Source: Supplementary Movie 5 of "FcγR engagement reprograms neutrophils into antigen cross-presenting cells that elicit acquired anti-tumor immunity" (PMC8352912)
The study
The authors expose mouse and human neutrophils to antibody-antigen complexes that bind Fcγ receptors, and test whether the cells take on properties of antigen-presenting cells and how T cells respond to them.

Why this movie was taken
It belongs to the intravital two-photon imaging of the popliteal lymph node in living, anaesthetised wild-type C57Bl/6 mice. GFP-labelled OT-I CD8+ T cells (green), specific for an ovalbumin peptide, were injected intravenously; 30 min later RFP-labelled neutrophil-derived cells (red), made by treatment with ovalbumin-anti-ovalbumin complexes and culture with GM-CSF, were injected into the footpad. Imaging was at day 3. This field is an area without the red cells; Movie 4 shows an area with them. A vascular dye was also injected; whether it is displayed is not stated. One panel; xy sections every 1.5-2 s; printed clock about 4:05 to 8:58 min. Scale bar 15 µm.

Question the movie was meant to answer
How are the CD8+ T cells distributed, and how do they behave, in a lymph node area without transferred red cells?

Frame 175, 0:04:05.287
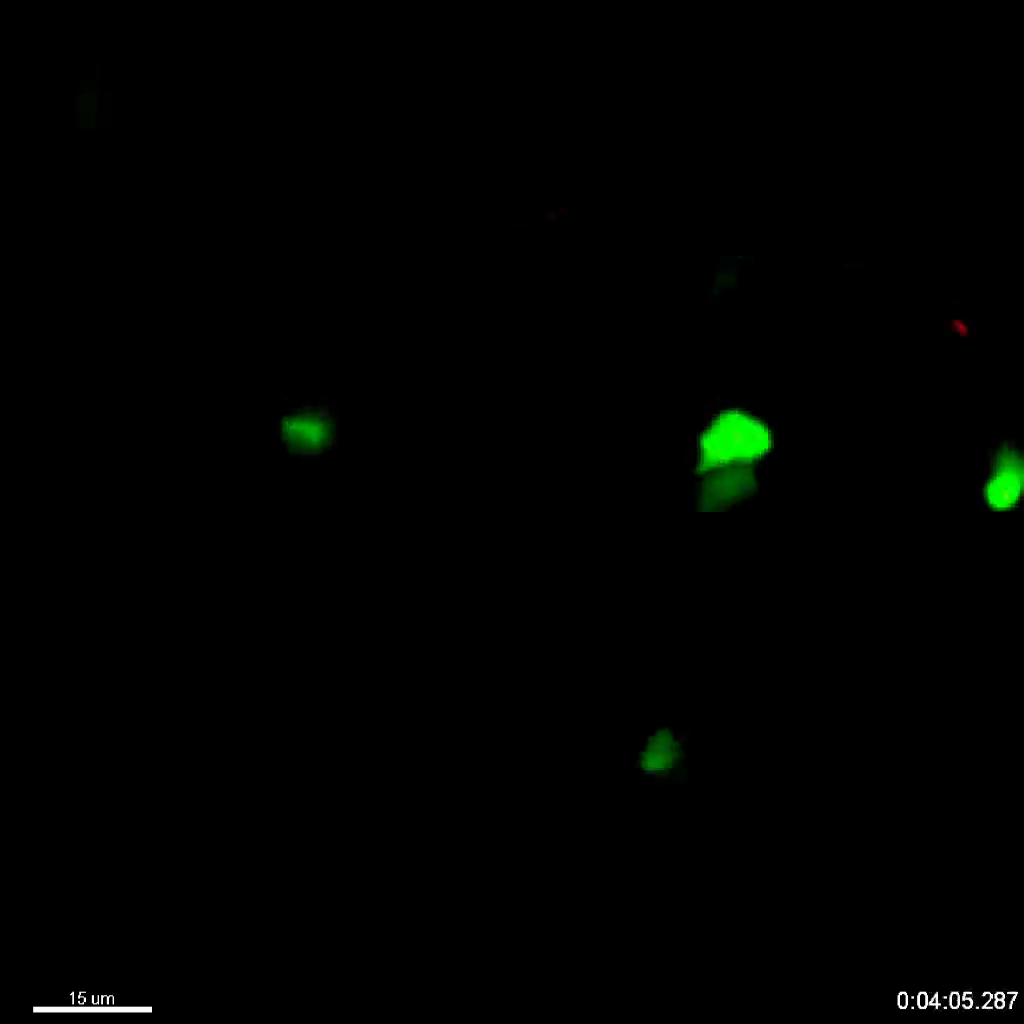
The OT-I CD8+ T cells are thinly scattered in this part of the popliteal node: about five GFP-positive cells lie in a field roughly 130 µm across, mostly tens of micrometres apart. The dark space between them is presumably packed with unlabelled lymphocytes, stroma and dendritic cells.

In other lymph node studies, naive T cells crawl along the stromal network at around 10 µm per minute, scanning dendritic cells for their peptide-MHC; recognising it makes them slow, stop and often cluster. Here the OT-I receptor reads an ovalbumin peptide on MHC class I. The experiment asks whether neutrophil-derived cells loaded through Fcγ receptors can present it, and this field shows T-cell behaviour where those cells are absent. At day 3, though, some OT-I cells could already have met antigen elsewhere.

No RFP-labelled cell body is present; the one RFP-channel speck, about 2 µm long, is too small and could be a fragment or autofluorescence. Most T cells are compact, 5-9 µm across, and the one at the field's edge has a bright body with a dimmer extension, perhaps a migrating shape. A bright and a dim cell appear to touch, though they may only overlap in depth, and brightness may reflect depth as much as GFP content. One frame cannot show whether any is crawling or arrested.

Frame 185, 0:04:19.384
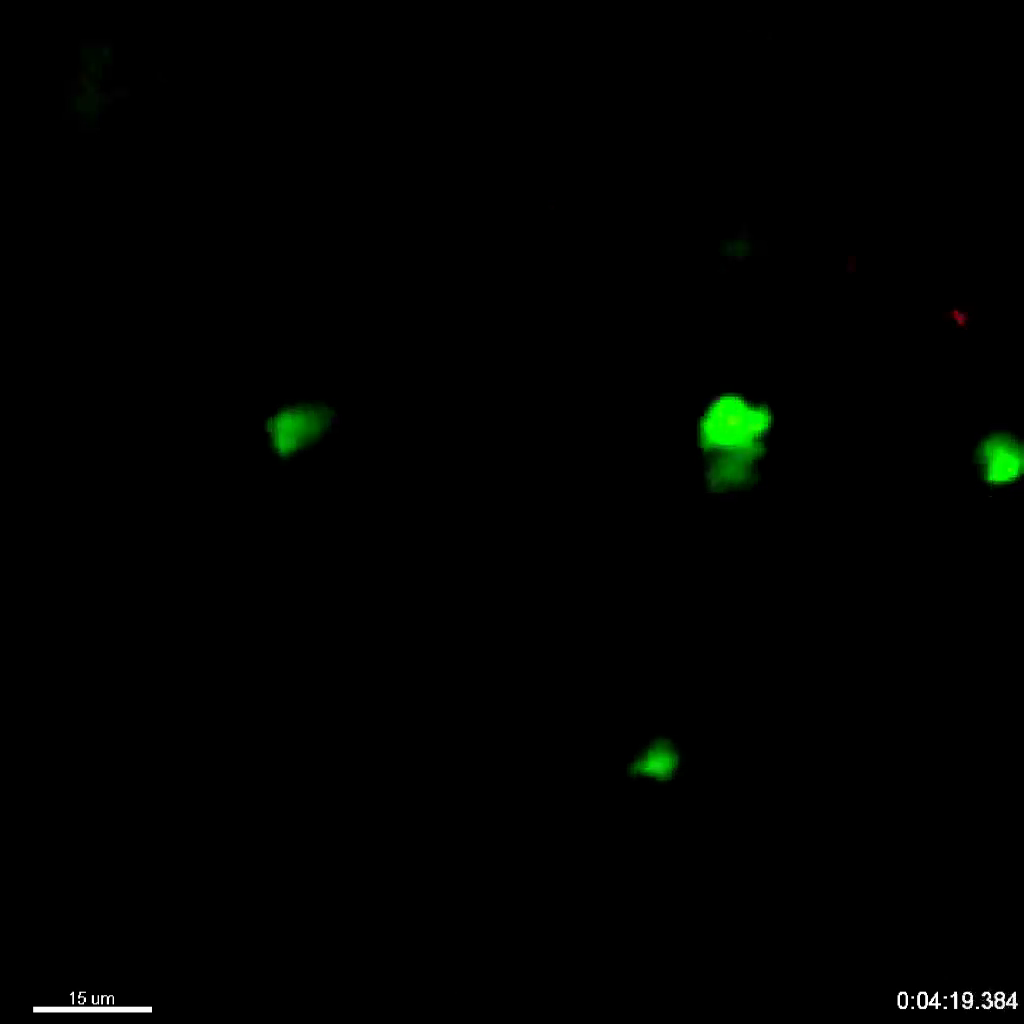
The OT-I cells are remodelling their shapes without yet travelling far: over 14 s, most centres shift by only about 1-2 µm. The cell at the field's edge changes most. Its bright body moves about 3 µm toward its dim extension while the extension's tip barely advances, so the cell becomes rounder. That supports the migrating shape suggested earlier, probably with myosin contraction bringing the rear up behind the front, although simple rounding or movement through the imaging plane could look similar.

The isolated cell far from the pair stretches into a wedge by pushing one side out nearly 2 µm as its opposite side stays put, and the lowest cell forms a small pointed protrusion; both probably reflect actin-driven probing. The bright cell of the touching pair becomes lobed. The pair stays together and shifts about 2 µm; the RFP speck moves about 1 µm the same way, so some of this may be tissue drift. The interval is too short to call any cell arrested.

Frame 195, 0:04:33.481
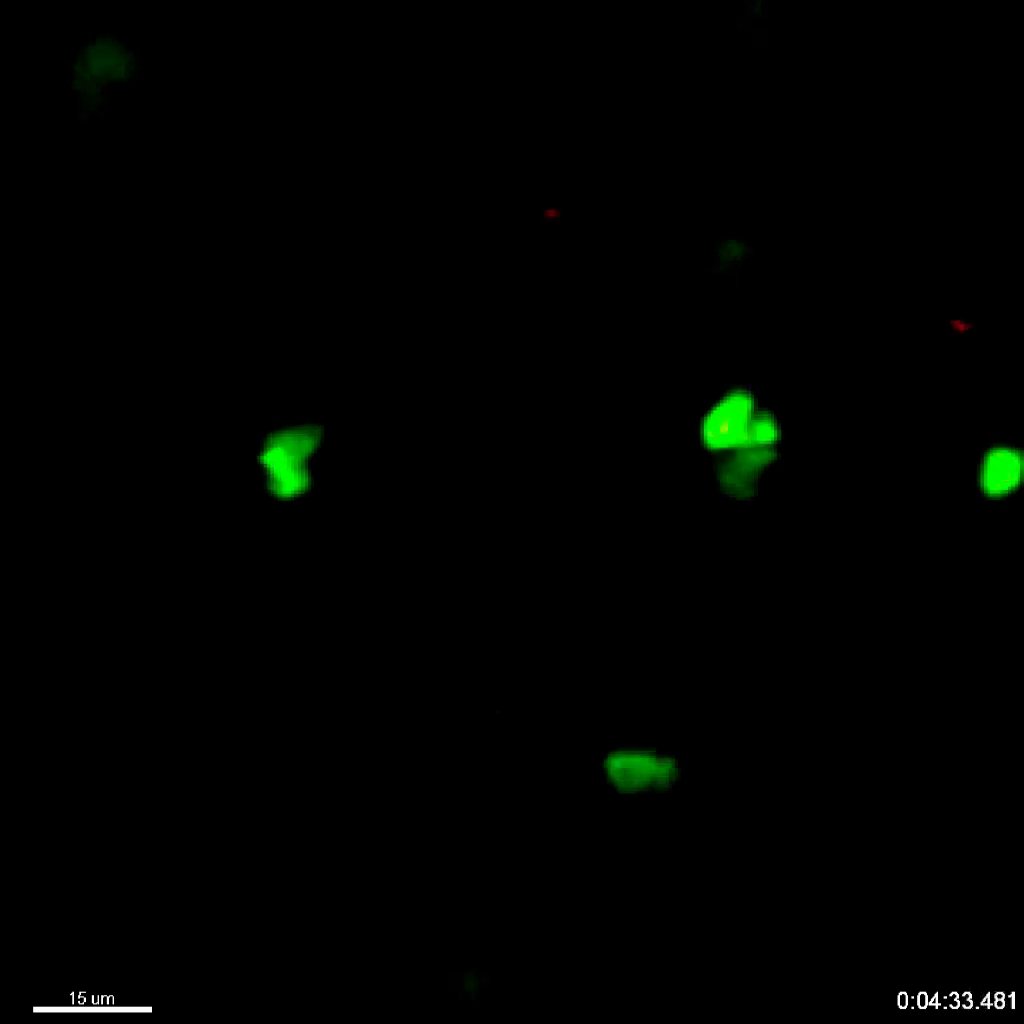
Two OT-I cells are now crawling in the usual amoeboid way, front first and bulk behind, and in different directions, so tissue drift cannot explain it. The lowest cell lengthens its pointed protrusion, then widens it as the cell body fills it; the front gains about 3 µm while the rear holds, stretching the cell from 6 to 9 µm. That supports the probing suggested earlier.

The isolated cell appears to turn: a new lobe grows from one corner, at an angle to its dim extension, advancing about 5 µm in 14 s (roughly 1 µm may be drift), then thickens and brightens as the extension draws in slightly. Actin polymerisation at the front with myosin-driven flow behind is the likely engine, though some brightening may come from movement into the plane.

The touching pair stays together while a cleft deepens in its bright member, which is therefore active without travelling. The edge cell is smoothly rounded and shifts little beyond drift.

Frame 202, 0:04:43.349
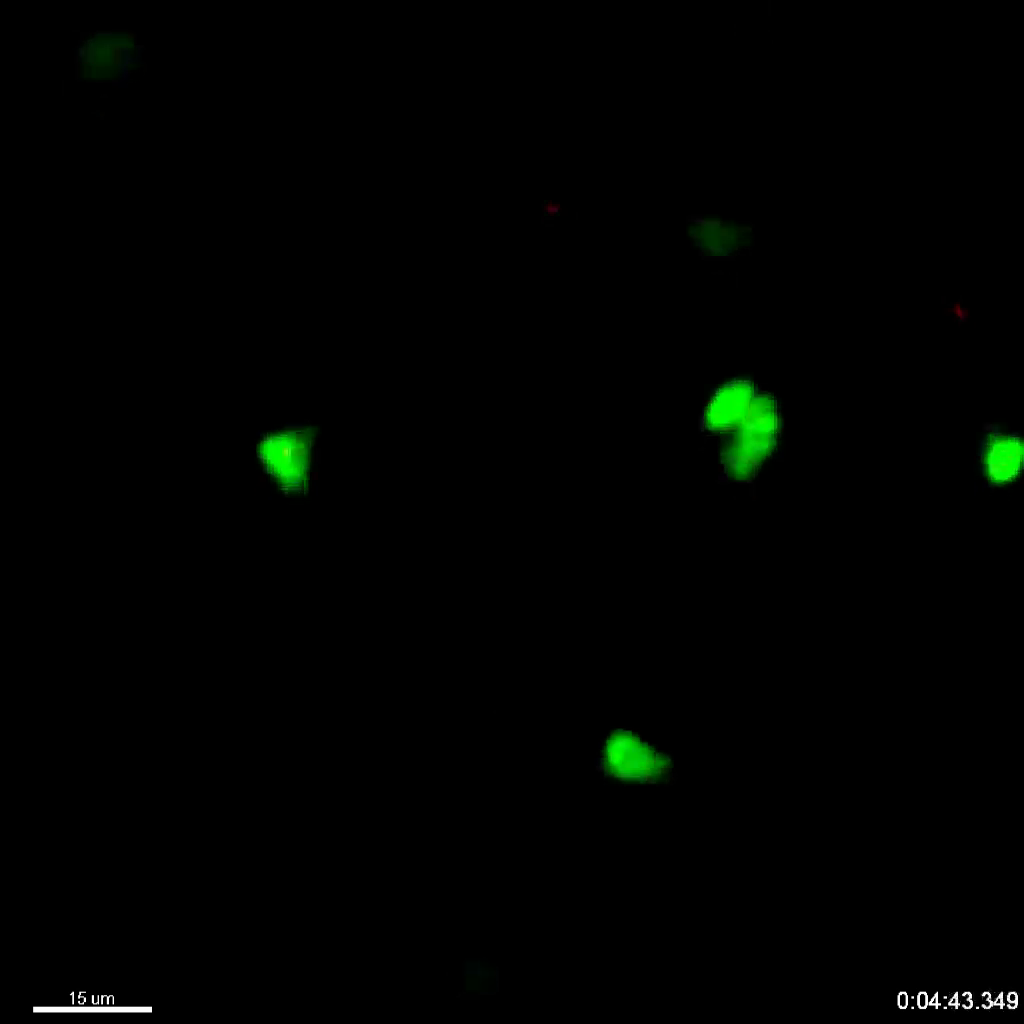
The OT-I cells are between steps rather than gaining new ground: over 10 s the edge and lowest cells move up to 2 µm the same way as an RFP speck, so most of this is tissue drift. The lowest cell nonetheless carries its crawling step forward inside the cell. Cytoplasm gathers in the end it had pushed out, which broadens and brightens, while the opposite end tapers as a trailing rear would. The isolated cell's new lobe stops advancing and the cell becomes a compact wedge, so its turn has paused.

The touching pair needs reinterpreting: the smaller lobe I assigned to the bright cell now forms one elongated body, about 10 µm long, with the brightening dim cell, so the cleft probably separates two neighbours lying side by side. The dim cell has perhaps risen into the plane; a third cell cannot be excluded. This contact persists without any RFP-labelled cell visible beside it.

Above the pair, a faint patch widens from about 3 to 7 µm, probably another T cell entering the section.

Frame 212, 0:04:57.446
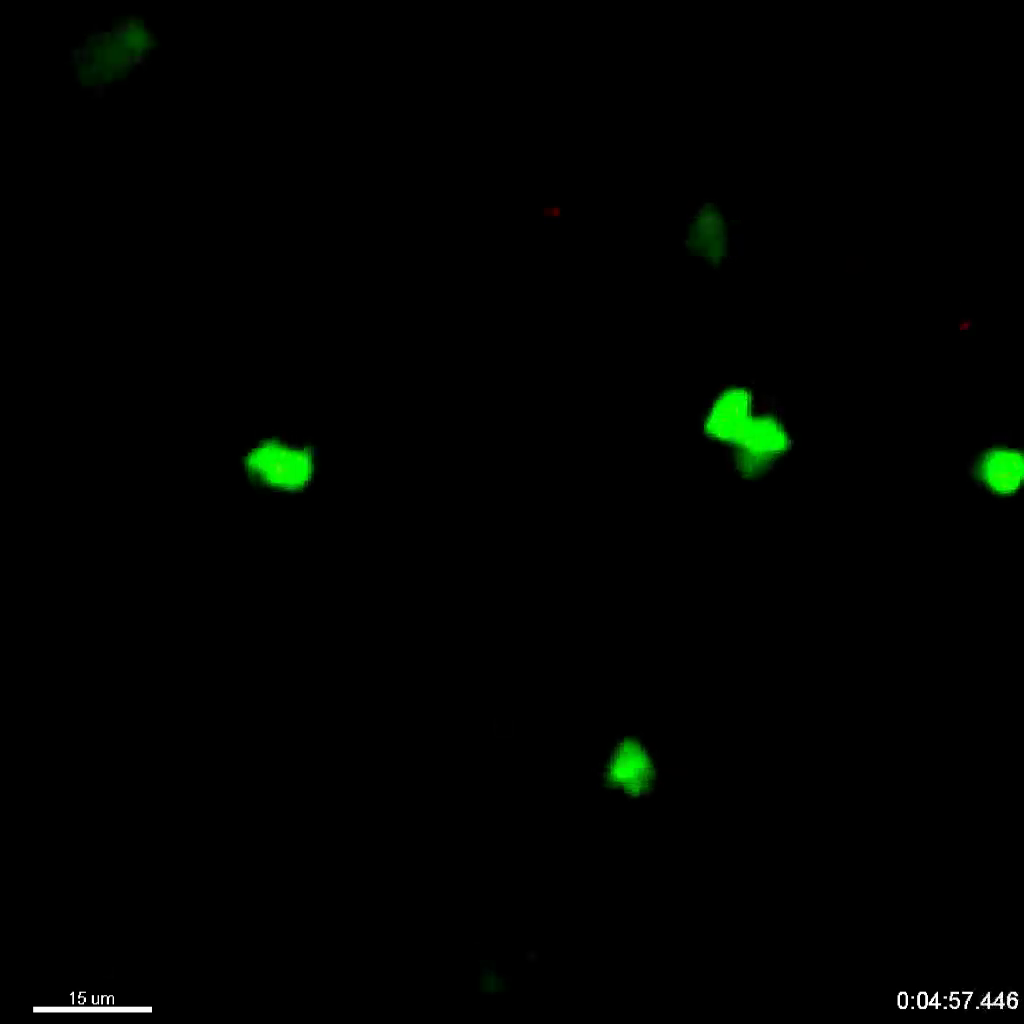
The lowest OT-I cell completes a small crawling step. Over 14 s its tapered rear draws in about 2 µm while the front holds, leaving the cell compact and taller than it is wide. Since 4:05 its front has advanced about 4 µm and its rear nearly 3 µm, roughly 4 µm per minute, against slight drift. Actin-driven extension followed by myosin-driven rear retraction is the likely engine.

The isolated cell pulls in its corners and spreads sideways, gaining about 1.5 µm on one side; its turning steps have carried it about 5 µm since 4:05, so it too is crawling slowly rather than only probing.

The faint cell above the pair swings its long axis by about a right angle, supporting its identity as a live T cell. The dim corner cell lengthens from about 7 to 10 µm, its brighter tip advancing against the shared 1-2 µm drift, so it is probably crawling, though it may also be rising into the plane.

The pair stays together. The elongated body beside the bright cell splits into a bright lobe, broadly joined to that cell, and a dim tail, making my two-neighbour reading less secure. The edge cell stays round, moving only with drift.

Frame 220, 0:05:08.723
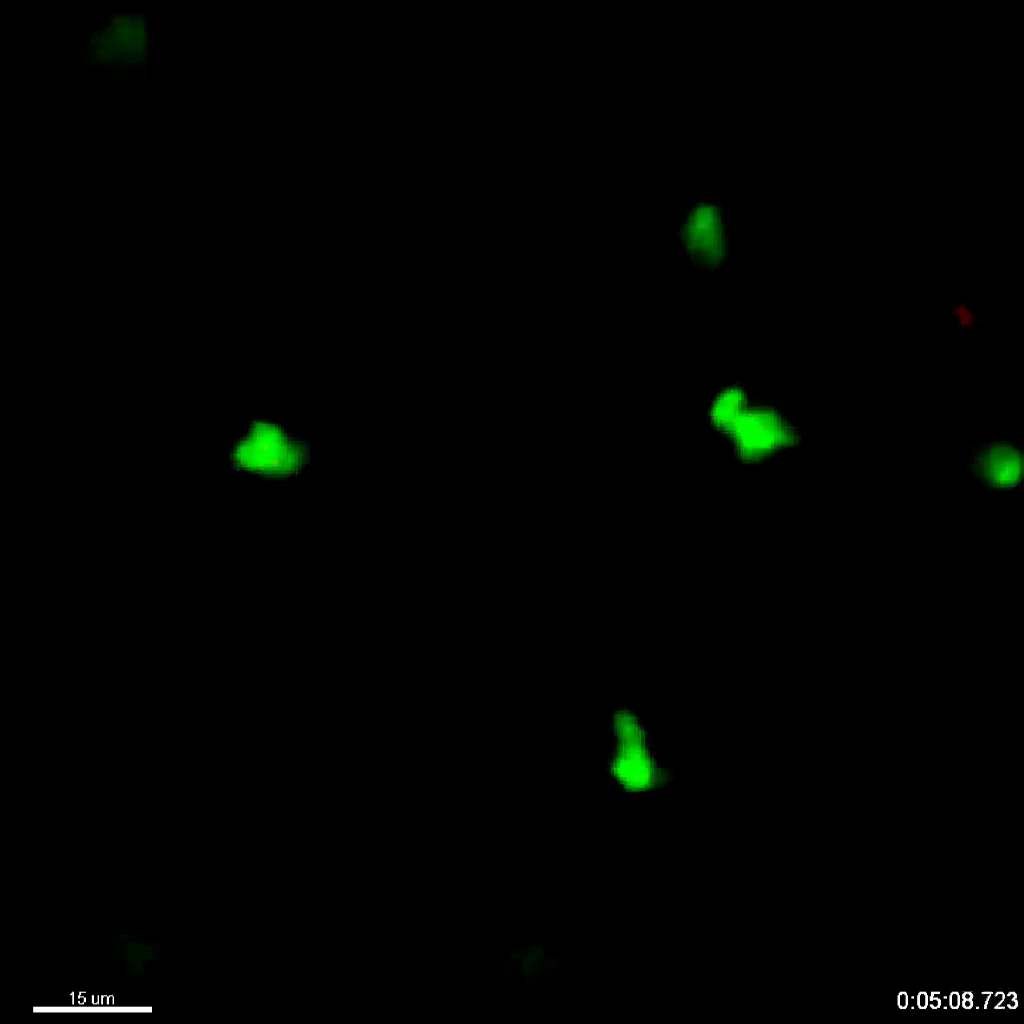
The lowest OT-I cell repolarises, sending out a narrow process roughly at a right angle to the line of its last step. The process starts about 4 s into the interval, grows roughly 3 µm in 6 s and then stalls, while the bright body stays put, stretching the cell from about 8 to 10 µm. Fast, local actin growth without forward flow of the body suggests a probe, or the first half of a new crawling step in a new direction.

The isolated cell raises a new lobe and its base follows by nearly 2 µm, slightly more than the drift of about 1 µm, so it probably gains a little ground.

In the touching pair, the upper lobe shrinks as its neighbour broadens, puts out a pointed tip and loses the dim tail; the visible area falls by about a sixth. One cell could be sliding out of the plane, or a single lobed cell could be shifting its cytoplasm. The corner cell's rear draws toward its tip, fitting crawling, but the cell also dims, so it may be leaving the section. The edge cell dims while the faint cell above the pair brightens, probably through opposite changes in depth.

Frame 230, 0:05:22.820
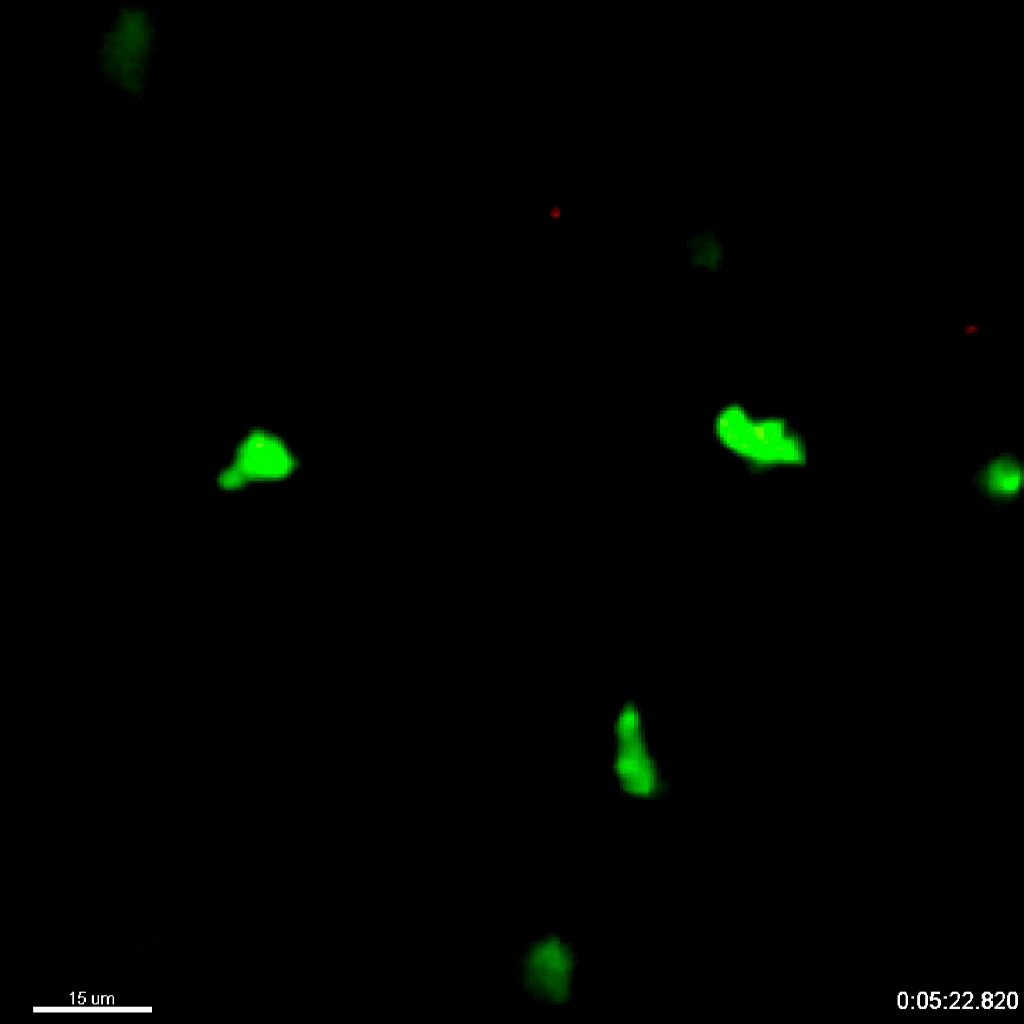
The lowest OT-I cell turns its thin probe into a real part of the cell. The process brightens and thickens as the body dims, and the cell lengthens from about 10 to 12 µm. Its tip gains roughly 1 µm against the drift of 1-2 µm, so cytoplasm is probably flowing forward as in the first half of a crawling step, although the rear has not yet followed.

The isolated cell absorbs its recent lobe and pushes out a narrow, knobbed process about 3 µm long at another corner, mostly in the last 6 s: another change of polarity without travel.

In the touching pair, the cleft partly fills and both lobes become similarly bright, which favours one lobed cell, though two overlapping cells remain possible.

A new T cell enters the section beyond the lowest cell, while the one above the pair fades. The corner cell returns about 11 µm long, so it had not left. Migration in depth or a small tissue shift could explain these exchanges. A second RFP speck, about 1 µm, is too small to be a cell.

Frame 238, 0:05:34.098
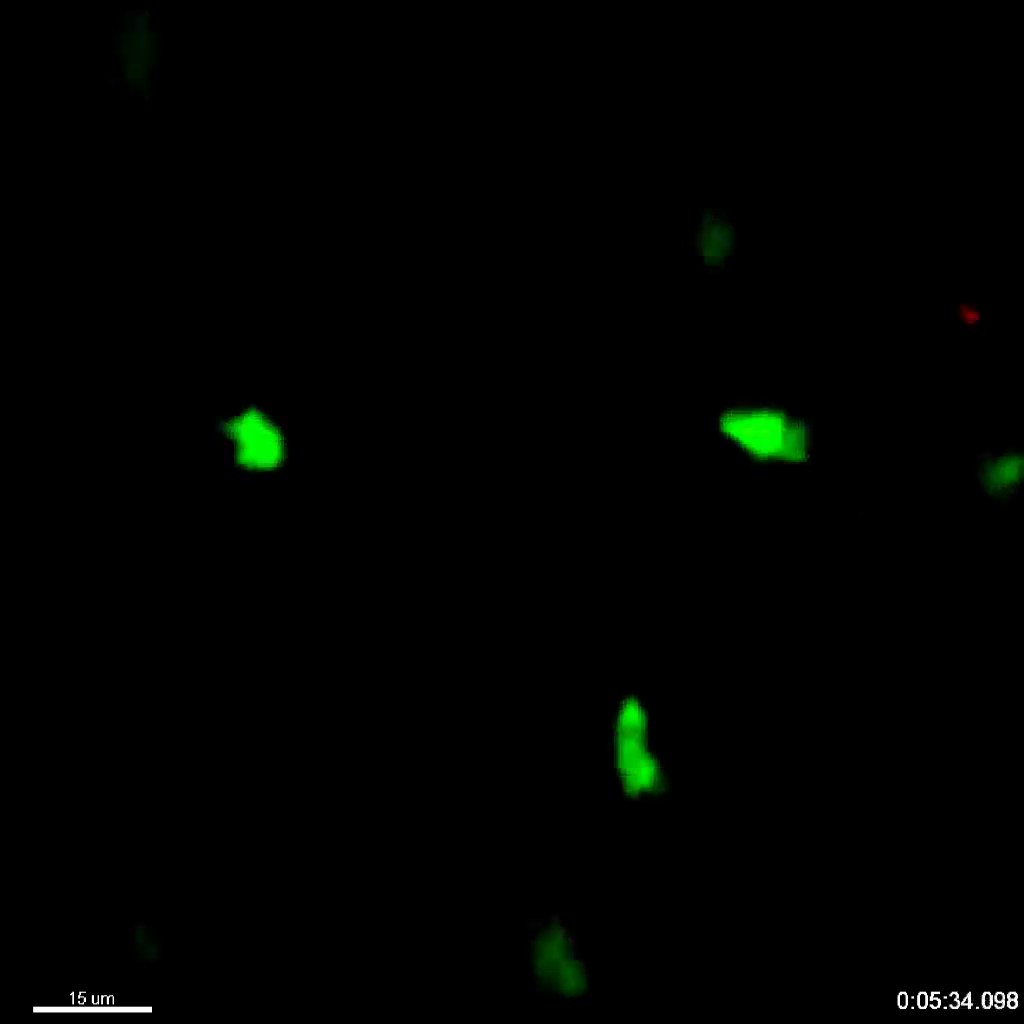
The isolated OT-I cell abandons one protrusion and starts another. Its knobbed process draws into the body over about 7 s, and a short new process, 1-2 µm long, then appears at a neighbouring corner. The body shifts about 2 µm toward this side, slightly more than most neighbours, so it may gain a little ground. Retracting before re-extending suits local myosin contraction followed by new actin growth, probably a change of direction.

The long cell, which I have been calling the lowest, fills its process until front and rear are similarly wide and bright. Its rear still holds and it stays about 12 µm long, so the crawling step remains incomplete, perhaps because the rear is still adherent.

The pair's cleft closes, leaving a bright wedge with a sharply bounded dim end; that weakens my one-cell reading and makes two touching cells plausible again. The corner cell nearly fades out and the edge cell dims, probably through changes in depth. Still no RFP-labelled cell body is present.

